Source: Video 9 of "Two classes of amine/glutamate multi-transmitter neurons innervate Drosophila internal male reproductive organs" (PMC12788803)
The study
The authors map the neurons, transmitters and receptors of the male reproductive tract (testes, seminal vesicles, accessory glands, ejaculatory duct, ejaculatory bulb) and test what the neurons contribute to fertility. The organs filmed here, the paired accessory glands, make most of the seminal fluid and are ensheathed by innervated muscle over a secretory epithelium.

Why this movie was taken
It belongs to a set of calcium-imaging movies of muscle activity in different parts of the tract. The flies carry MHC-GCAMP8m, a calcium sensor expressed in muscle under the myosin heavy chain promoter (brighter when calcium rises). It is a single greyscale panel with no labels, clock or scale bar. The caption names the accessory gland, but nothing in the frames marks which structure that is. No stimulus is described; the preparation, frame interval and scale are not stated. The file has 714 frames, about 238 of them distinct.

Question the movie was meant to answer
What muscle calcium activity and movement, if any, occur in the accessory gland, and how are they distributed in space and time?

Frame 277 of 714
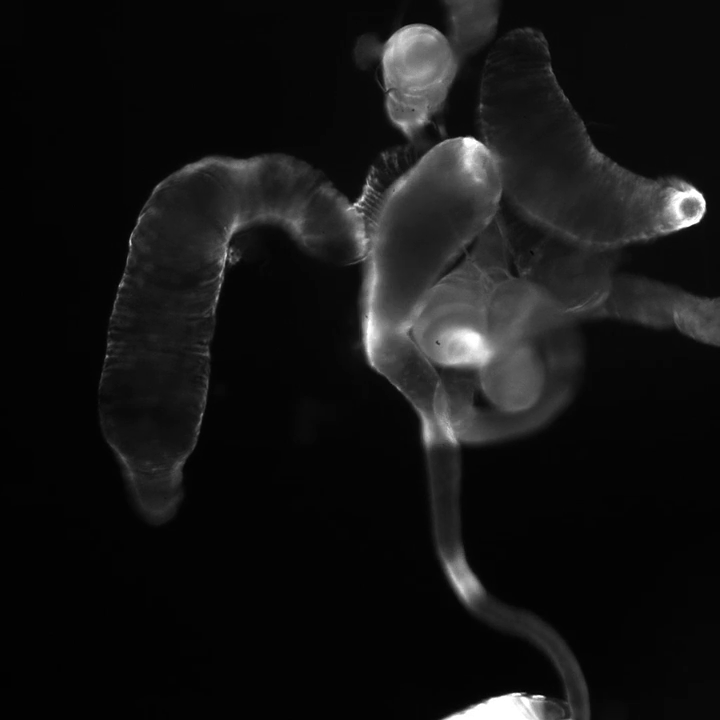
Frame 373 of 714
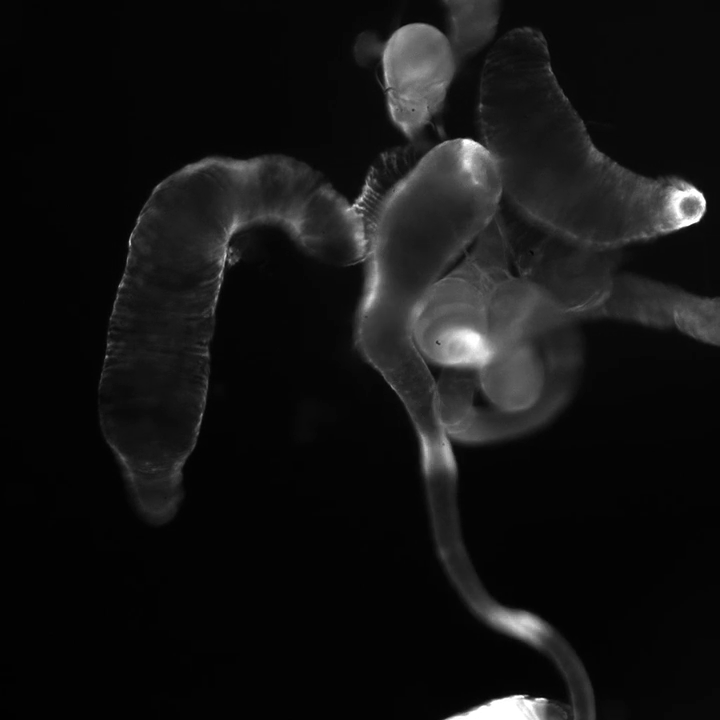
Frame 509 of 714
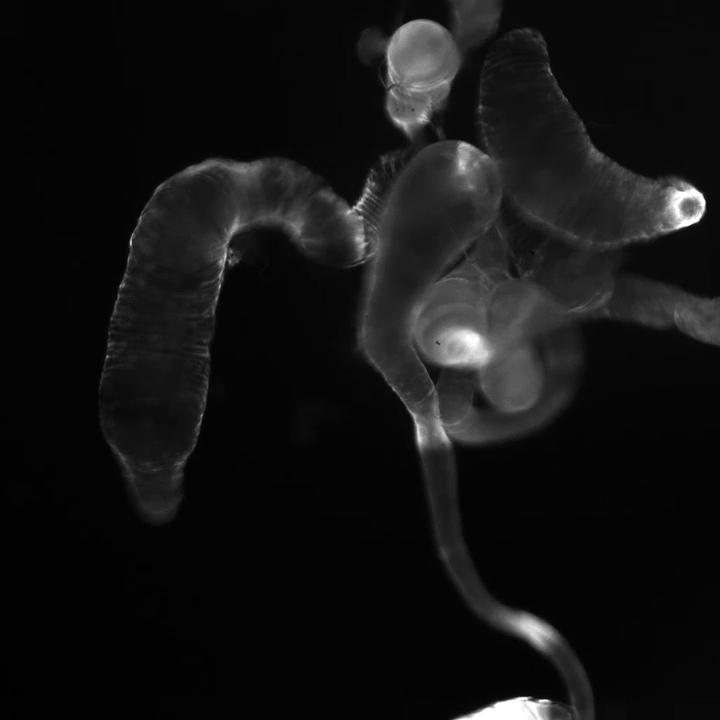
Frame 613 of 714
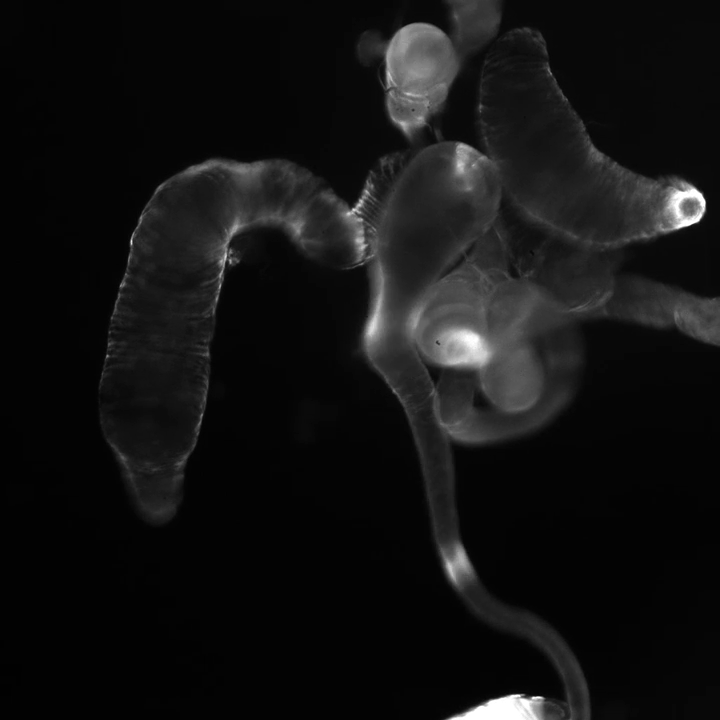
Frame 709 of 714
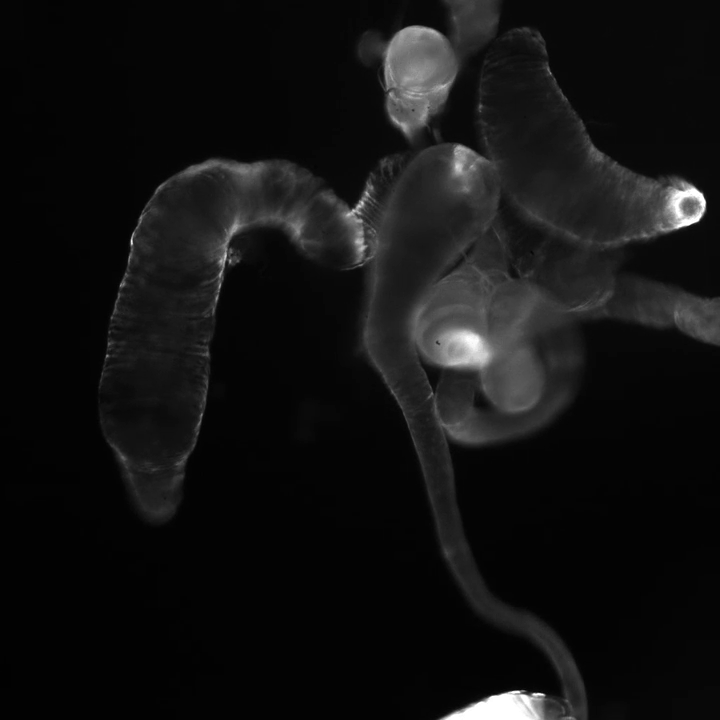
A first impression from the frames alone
Waves that start above the bend run only toward the bulb and do not re-excite the dome. In late cycles (for example frames 446, 486, 526 and 567) calcium rises in the wall above the bend and the band travels down the stalk, while the dome keeps only its steady patch. Earlier, calcium could travel from dome to bend. A wave started mid-tube in uniformly coupled muscle should spread both ways, so the wide duct has either become uncoupled, is polarised for one-way conduction, or is driven segment by segment by nerve. One-way pumping from a mid-tube starting site would prevent reflux toward the glands.

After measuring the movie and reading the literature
Mid-duct waves spread both ways, fading upward
In one fly's sperm duct, a starting point partway down takes over after the top of the duct falls silent, and its muscle waves also spread a short way backward, clearly far in only one of six late beats and never to the top.

What could not be tested comes first. Cause needs focal stimulation and block of gap junctions or nerves, and the claim needs repeat preparations. There is one preparation here. In Video 7, the only other usable view, about 14 waves all appear to start at the top.

The tube carrying the waves is the ejaculatory duct: a wide dome, a bend, and a narrow stalk to the bulb (Figure 1). The caption names the accessory gland, but the strongest activity is in the duct.

The first reader said late waves start above the bend, run only toward the bulb, and leave the dome silent. The first and third points hold. There are 16 duct beats and 9 dome beats, the last at frame 363. The six later beats start at a spot on the left wall. In the four measured, the dome strip near the wall rises by 0-2 grey levels, against 42 in beat 1. A deeper dome strip rises by 3-4 late after two of them, probably drift.

The second point fails as a strict rule. In 6 of 6 dome-silent beats, calcium rises later just above the focus than at it. Most of these climbs are short, close to the time resolution and to the size of the starting patch. One is long and secure: after the 401 beat a front climbs about 55 pixels in 29 frames, fading from 29 to 6 grey levels. It runs in order at two depths; at a third it is too weak to order. A second long climb, after 477, may be gland movement. None reaches the dome. Earlier, two beats (214, 244) climb to meet the descending dome wave, giving a V in the front times.

The delay from dome to duct shrinks from over 20 frames to 6, then reverses. This suggests a second starting point drifting free and outlasting the first. Dome waves also weaken in the zone between the sites as they travel down. Poor conduction seen in both directions argues against a one-way valve. Whether the zone is uncoupled, refractory or running down is untested; both rhythms slow and the duct falls silent. Nerve drive is untested here, though the paper notes that duct waves survive nerve cutting. The anti-reflux function has no support.

The paper places the origin of duct waves in the seminal-vesicle sphincter and does not mention this exception. Multiple pacemakers and waves that fail part-way are known in mouse organs. What is left as new is one fly duct showing a mid-duct start with weak upward spread.

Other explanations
The figures are not exclusive.
1. Strict one-way conduction (first reader): about 8%. For: 5 of 6 late beats have only short or insecure upward spread. Against: the 401 front, ordered at two depths, and the two V-shaped beats.
2. Nerve-driven segmental firing: about 8%. For: the duct is innervated. Against: the source, citing Norville 2010, says duct waves persist with all nerves severed. Not tested in this movie.
3. Dome run down or inexcitable, rather than uncoupled: about 40%, compatible with the main reading. For: dome rhythm slows and stops. Against as the whole account: the 401 front fades out at s about 124, before the dome strip, and dome waves weaken in the gap while the dome still beats.
4. Hidden descending trigger (behind the gland neck or on the far wall): about 12%. Against: no dome beat after 363 while the focus fires six times.
5. Movement or gland-neck overlap imitates upward spread: about 10% for the 401 front, likelier for 477. Against for 401: two inner strips agree and the outside strip has no matching moving front.
6. Growth of the starting patch and blur, not conduction, for the short climbs: cannot be excluded at this frame rate.
7. Stretch from displaced fluid sets the focus: cannot be tested here.

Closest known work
Nearest: PMC12788803 (source, opened): same reporter and organ, spontaneous duct waves with a seminal-vesicle sphincter pacemaker. Left as new: in one preparation, a mid-duct starting point that outlasts the dome, and some upward spread.
PMC10844222 (mouse internal anal sphincter, opened): several autonomous smooth-muscle pacemakers, with waves that may run two opposite ways; other organ and animal.
PMC9614935 (mouse renal pelvis, opened): some waves fail before the distal end; discusses retrograde or ectopic waves but did not see them at any dose of the drug tested.
PMC10146185 (Rhodnius male tract, opened): duct, glands and vesicle each contract spontaneously in vitro after nerves are cut; no wave mapping in the passages read.
Norville et al. 2010: known only from the source's citation, not read.

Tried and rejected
The outer-wall kymograph suggested a hard upper edge at s about 180; this was partly gland-neck overlap. The axial strip was too dim above the focus to decide. Automatic front tracking mislabelled early beats (rows 99, 159, 185, 215 and 339 lock onto the following beat), so beats are cited by measured time at s=200. My first version said three depths agreed on the upward front; only two show the order, so this is corrected. Eight literature searches returned no fly duct study of upward or mid-duct waves.

